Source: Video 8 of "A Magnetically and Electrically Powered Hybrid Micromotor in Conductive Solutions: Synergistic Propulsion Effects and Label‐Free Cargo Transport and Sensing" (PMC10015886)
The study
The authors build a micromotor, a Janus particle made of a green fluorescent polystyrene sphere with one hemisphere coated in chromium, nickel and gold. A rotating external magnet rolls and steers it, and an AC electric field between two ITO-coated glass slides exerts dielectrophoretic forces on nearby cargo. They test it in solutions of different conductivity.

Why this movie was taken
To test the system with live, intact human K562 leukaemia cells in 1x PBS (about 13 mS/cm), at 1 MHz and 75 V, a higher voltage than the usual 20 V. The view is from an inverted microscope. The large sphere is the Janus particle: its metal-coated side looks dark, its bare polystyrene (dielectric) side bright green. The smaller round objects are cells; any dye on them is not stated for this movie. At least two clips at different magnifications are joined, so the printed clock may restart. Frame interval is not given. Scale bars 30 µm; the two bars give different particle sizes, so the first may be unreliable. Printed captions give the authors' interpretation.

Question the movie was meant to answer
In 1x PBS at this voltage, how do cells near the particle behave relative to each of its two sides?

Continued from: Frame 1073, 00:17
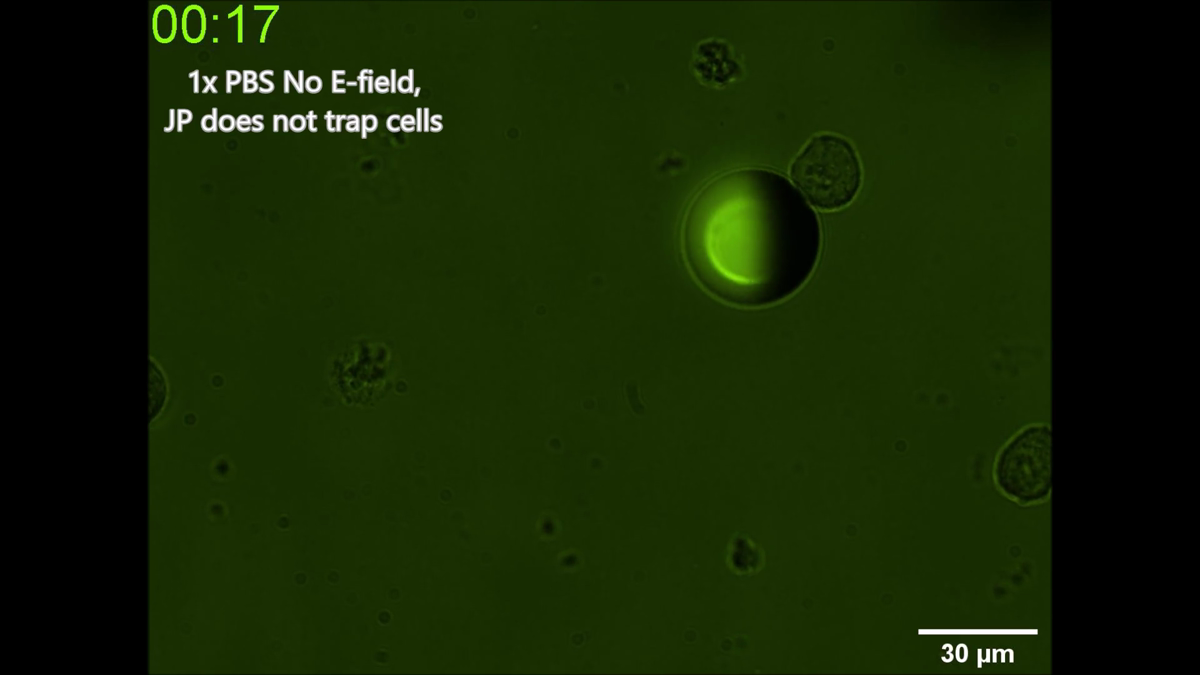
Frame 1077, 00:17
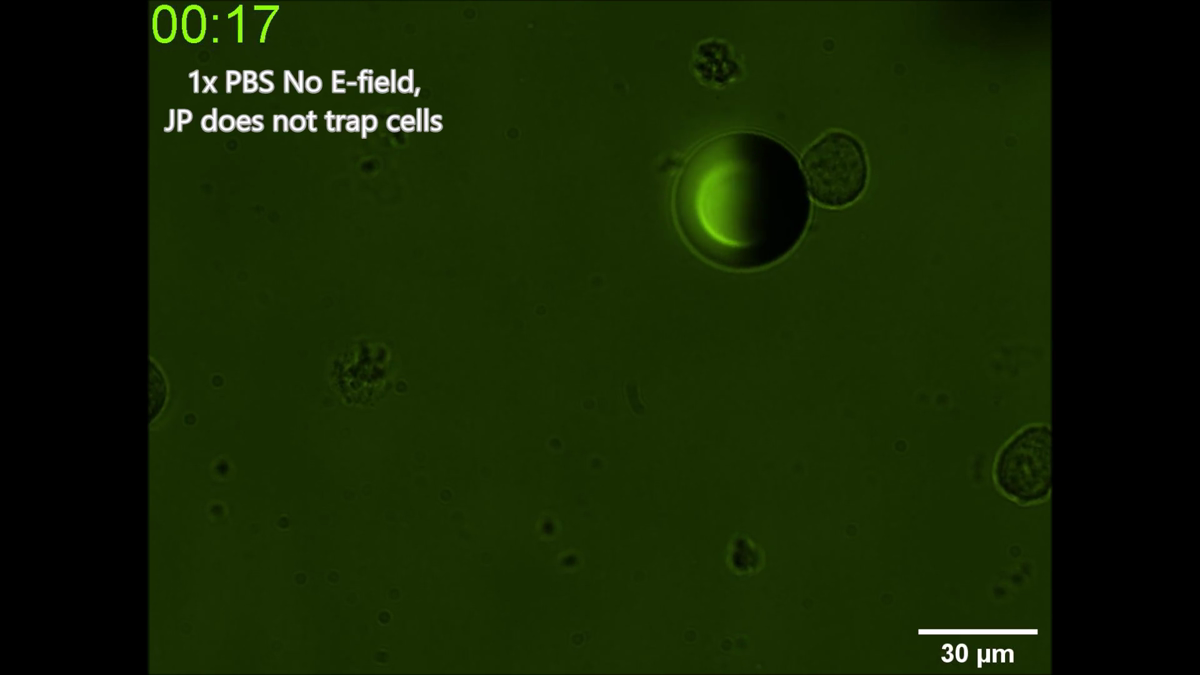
The K562 cell is being nudged aside rather than carried, as expected if no dielectrophoretic force holds it. Within the same printed second, the Janus particle advances about 10 µm, over a quarter of its diameter, along its metal–polystyrene boundary. The cell moves only about 2–3 µm, mostly outward, so its contact point slides from near the boundary toward the middle of the metal side. A firmly stuck cell should have travelled with the particle, so any membrane adhesion here is probably weak. Direct pushing and displaced fluid can explain the small outward step, while the distant ragged bodies stay put.

Contact has not yet broken, so the clearer test is whether the cell is left behind as the particle moves on. The cell looks cut off where it meets the metal, but a small sphere tucked under a larger one's overhang would look similar, so this need not be membrane flattening. Its outline remains continuous, without visible damage.

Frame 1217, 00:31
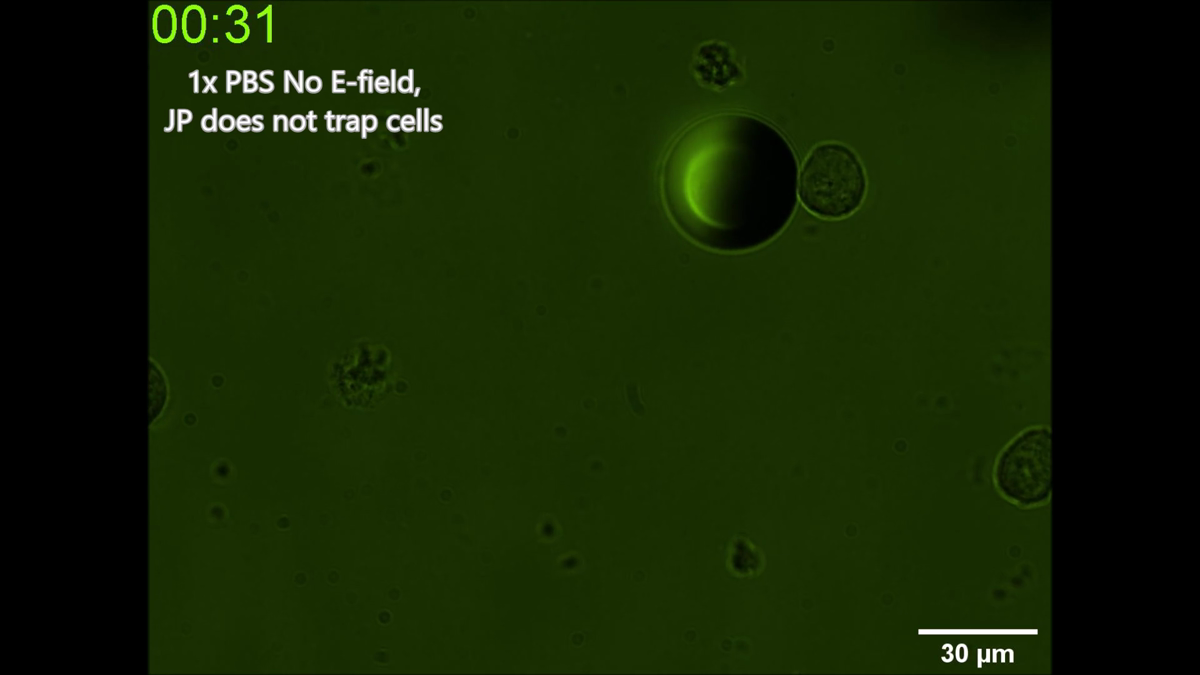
The K562 cell is left behind when the Janus particle rolls away, the clearest sign so far that metal contact alone does not trap it. The particle first slides along the cell until it sits beside it at 00:22. By 00:24 it has moved over a full diameter away, opening a gap of about one cell width. The cell shifts only about 2 µm, probably in displaced fluid or with brief membrane drag, so any adhesion is too weak for transport. The particle is back by 00:29 and rests metal-first against the almost stationary cell, which stays round with no visible damage.

On this excursion the particle rolls onto a ragged body, blurring as if lifted, then back across it by 00:26. The body is squashed and partly hidden but regains its shape in the same place, so it is probably stuck to the glass.

This makes dielectrophoresis a more likely contributor to the transport seen by 02:06, although the unpowered follower at 03:07 shows that coupling varies between cells.

The particle shows polystyrene at 00:24 and metal at 00:26, then stands its boundary upright again by 00:29 with the field off. Magnetic steering can therefore right it, so the abrupt righting at 01:05 is weaker evidence of electrical alignment than I suggested.

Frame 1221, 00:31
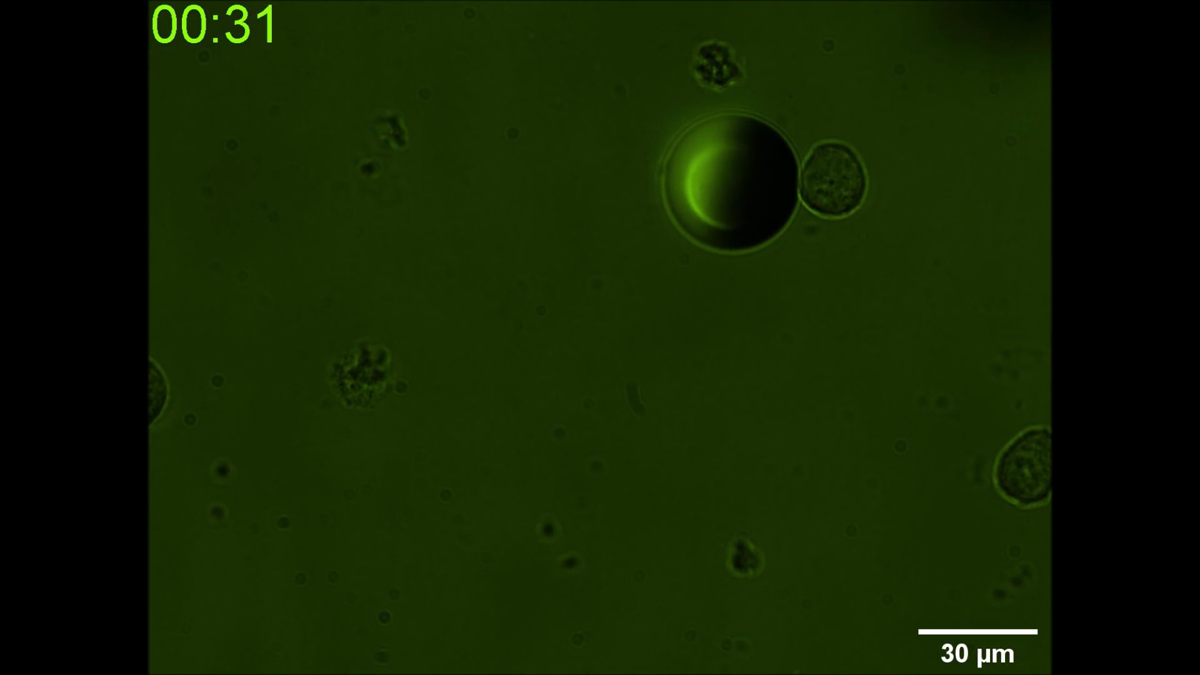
The K562 cell and the Janus particle do not visibly move within this printed second: the cell still rests against the middle of the metal side, and its outline stays round and continuous. Only the "No E-field" caption has gone. That may mean the unpowered test is ending, but it does not show that the field is on, because no cell or fragment shifts and the particle does not turn.

This pose is a useful starting point. The same cell was left behind from this side without a field, so if it now follows the particle away, dielectrophoresis would be a much stronger explanation than adhesion, though adhesion could still grow with contact time. The ragged body about 5 µm from the particle, near the metal–polystyrene boundary, is probably a dead cell. Any response it makes could differ from that of the intact cell.

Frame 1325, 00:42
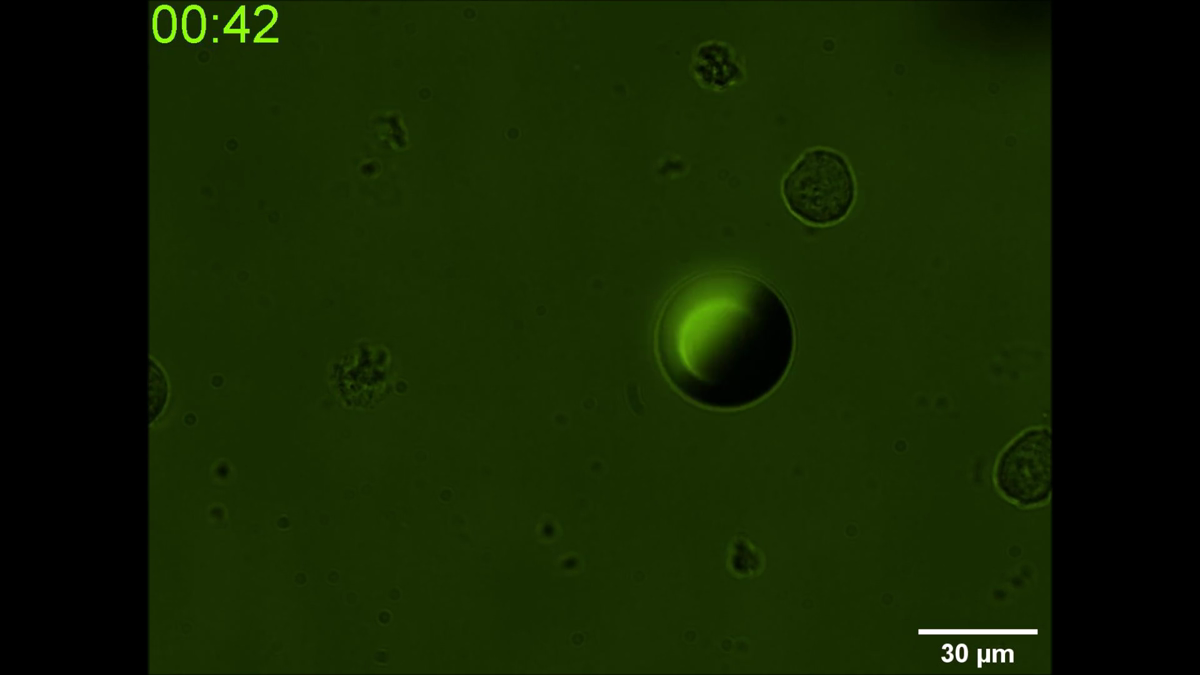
The K562 cell is again left behind, so nine more seconds beside the metal did not make it adhere firmly enough to be carried. Until 00:38 the Janus particle only shuffles a few micrometres against it. By 00:40 the particle has slid along the membrane while the cell barely moves, and by 00:42 it has pulled well over a diameter from its 00:31 position, opening a gap of about one cell width. The cell shifts only about 4 µm, into the vacated space and partly along the particle's path, probably through inflowing fluid or brief membrane drag.

This repeats the 00:24 result and suggests the field is still off, although without the caption a field too weak to hold the cell cannot be excluded. The nearby ragged body stays put, and a small fragment, previously hidden at the polystyrene side, is also left behind. Once clear of the particle, the cell shows a complete, nearly round outline, favouring overhang over lasting flattening, with no visible damage.

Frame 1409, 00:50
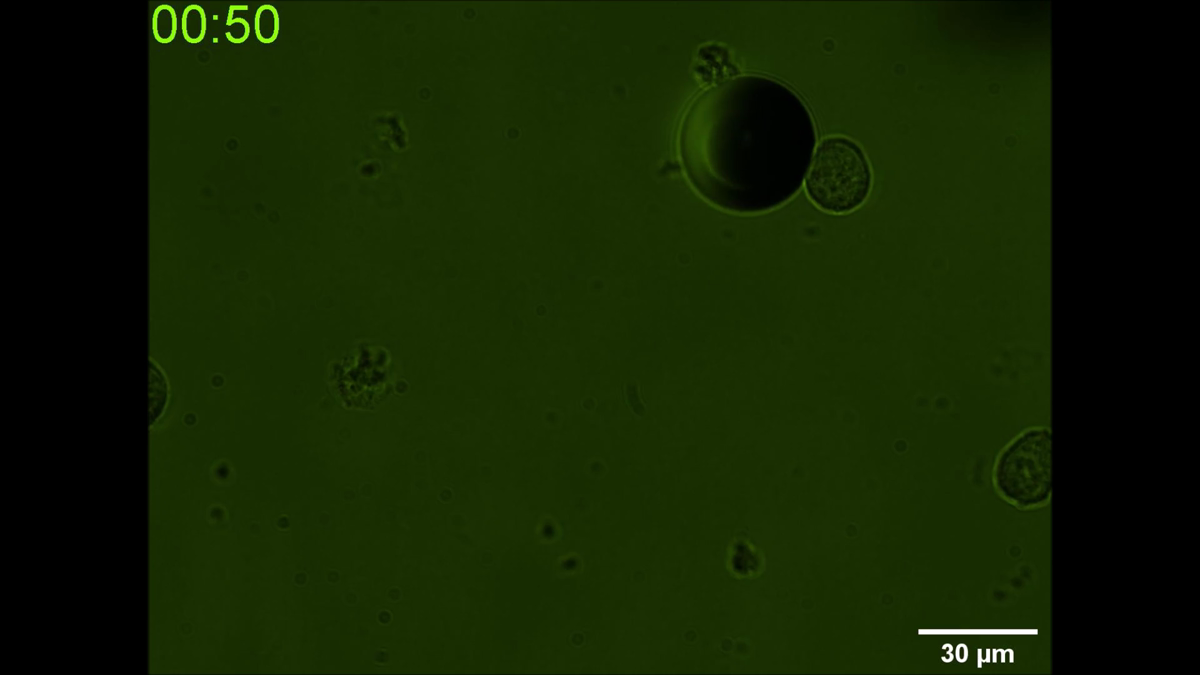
The K562 cell moves away from the returning metal side rather than toward it, so there is still no sign of dielectrophoretic trapping. After backing off another half-diameter by 00:43, the Janus particle reverses and rolls about one and a half diameters to reach the cell again. Between 00:43 and 00:46 the cell shifts about 5 µm ahead of it across an open gap, much as it did before the first contact, most simply because the particle pushes fluid in front of it.

From about 00:47 to 00:49 the particle slides some 18 µm past the cell, which moves only 1–2 µm, mostly outward. By 00:50 it rests against the middle of the metal side, with a continuous outline and no visible damage.

The varying amount of exposed polystyrene fits magnetic rolling without firm electrical alignment, so the field is probably still off. The ragged body now meeting the particle near its metal–polystyrene boundary barely moves. Whether either follows the particle's next departure will be the more telling test.

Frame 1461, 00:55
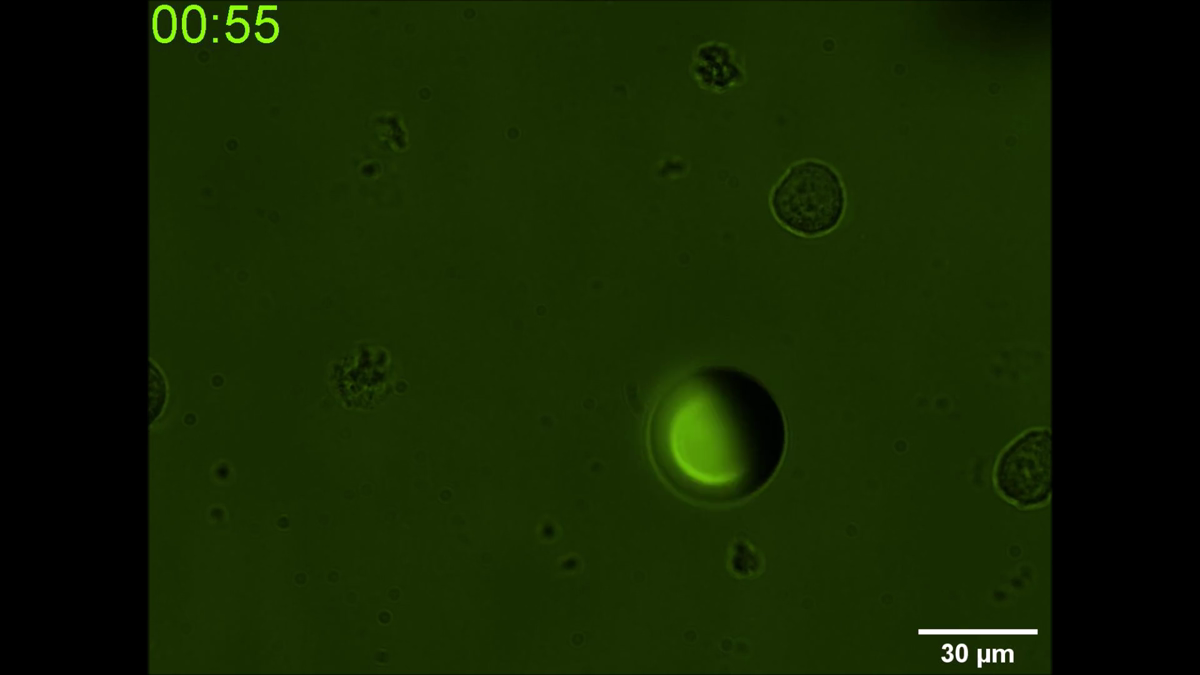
The K562 cell is left behind for a third time, so metal contact still gives no lasting hold. As the Janus particle rolls about two diameters away along its metal–polystyrene boundary, the cell first stays put, then moves roughly 9 µm between 00:51 and 00:54, partly along the particle's path and partly into the space it vacated. By 00:53 a clear gap has opened, yet the cell creeps a little farther before stopping, which fits inflowing wake fluid better than adhesion. Brief membrane drag may have contributed at the start, and a weak, transient dielectrophoretic pull cannot be excluded.

The ragged body and small fragment that met the particle stay in place, perhaps because they adhere to the glass. The exposed polystyrene repeatedly widens and narrows during the roll, as expected of a wobbling sphere turned by the magnet without firm electrical alignment. The field is therefore probably still off. The freed cell's outline is continuous and slightly angular, with no visible rupture.

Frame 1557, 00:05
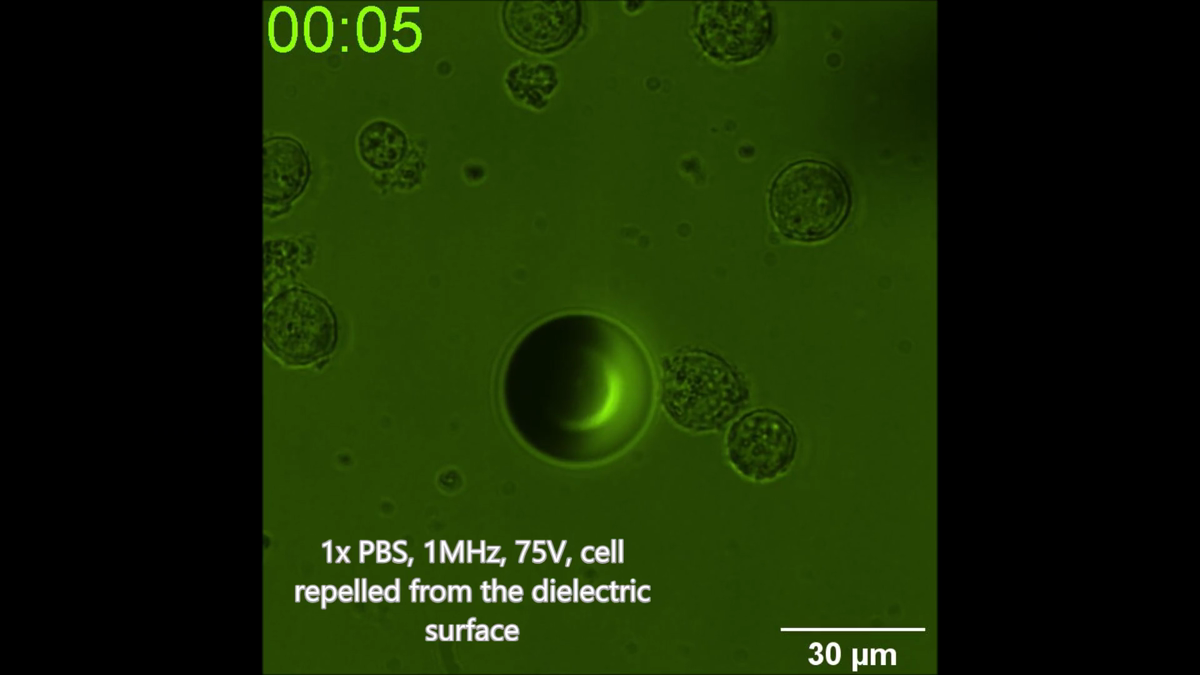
The earlier K562 cell stays free as its clip ends, with the Janus particle rolling only a few micrometres farther. In the new clip, the particle presents bare polystyrene to a different, touching pair of cells, but the nearer one is not yet repelled, whatever the caption says. The particle travels nearly half its diameter along the pair, mostly between 00:04 and 00:05, until its polystyrene faces that cell squarely. The cell shifts by less than about 1 µm while the gap narrows to a sliver, so attachment to the glass or to its partner may hold it, or any repulsion is still weak.

Both cells of the pair are rough and granular, unlike the smooth cells nearby. If their membranes leak, they may be repelled less than intact cells. The exposed polystyrene narrows to a crescent during the roll, so the magnet probably dominates the particle's pose. The caption gives the field settings, but the frames do not show when the field acts.

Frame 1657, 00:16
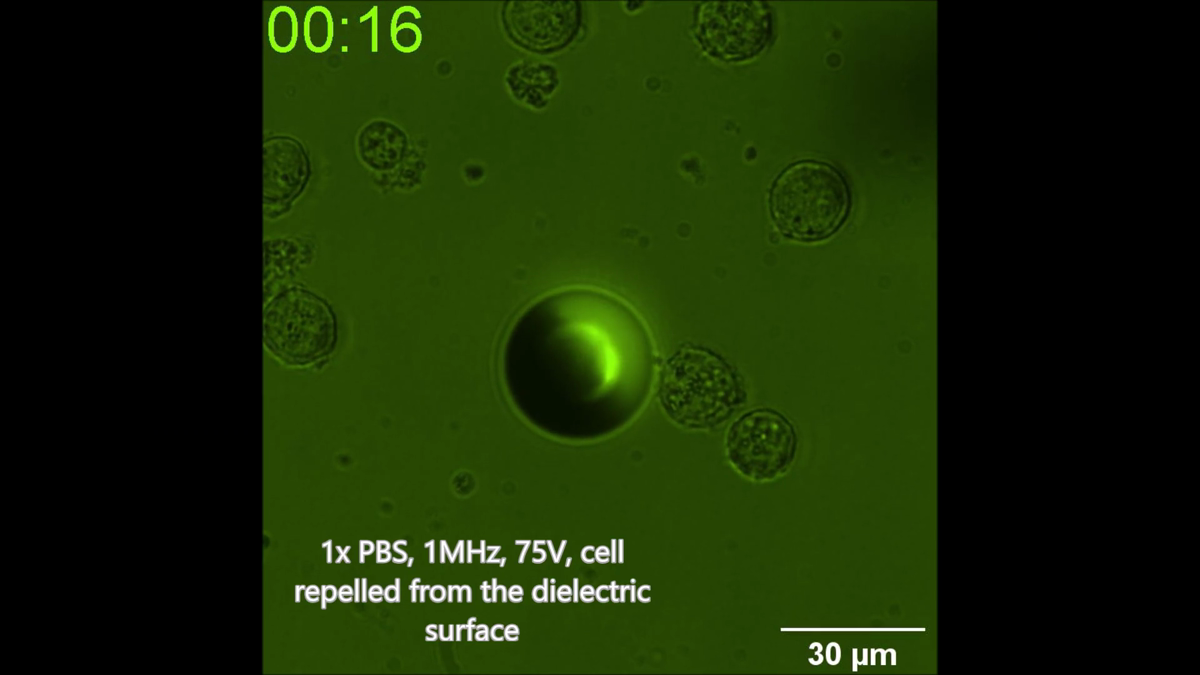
The nearer K562 cell still is not repelled, even though bare polystyrene faces it across a sliver of a gap for about eleven seconds. The Janus particle shifts only about 1 µm by 00:07, then holds its place and pose until about 00:14. Any sustained dielectrophoretic push had time to build a visible displacement in that pause, yet the cell's centre moves by no more than about 1 µm and its partner stays put. The field may be off or too weak, or attachment to the glass or each other may resist it. A free fragment drifts roughly 3 µm meanwhile, so the cells are held more firmly than loose debris.

The nearer cell's ragged margin rounds slightly, leaving a small body at the particle's edge. This is probably a bleb or fragment being nudged, and could be a weak adhesive bridge.

Between 00:14 and 00:16 the particle moves about 4–5 µm and swivels its polystyrene partly away, most likely under magnetic steering, without dragging the cell along.

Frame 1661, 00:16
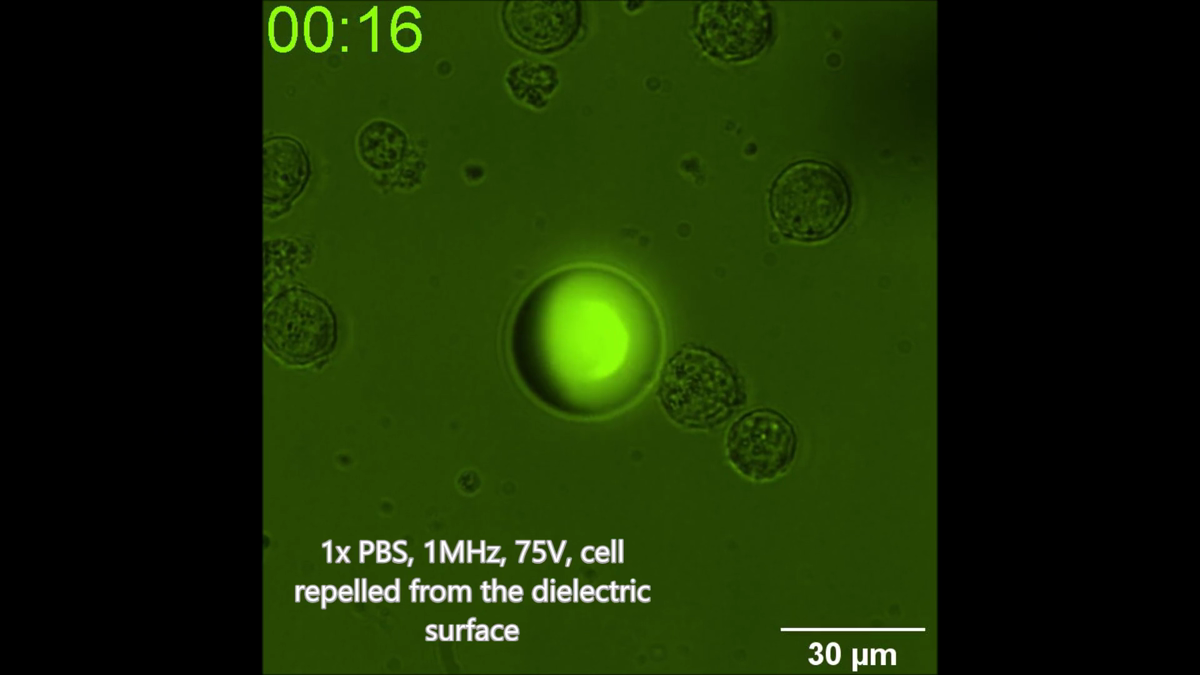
The nearer K562 cell is still neither repelled nor dragged, even though the Janus particle has turned its bare polystyrene back toward it within the same printed second. The particle moves about 4–5 µm along the cell, keeping a similarly tiny gap or light contact, while both cells of the pair stay put to within about 1 µm. A loose fragment drifts roughly that far, so attachment to the glass or to each other probably still holds the cells, and an absent or weak field remains possible.

The polystyrene now mostly faces the viewer, leaving only a crescent of metal on the side away from the pair. That turn is larger than rolling without slip over this distance would give, so the magnet probably spins or tips the particle; a tilted boundary argues against firm electrical alignment. The small body at the contact is no longer visible, perhaps hidden under the particle. If it was an adhesive bridge, it was too weak to pull the cell, whose granular outline is otherwise unchanged.

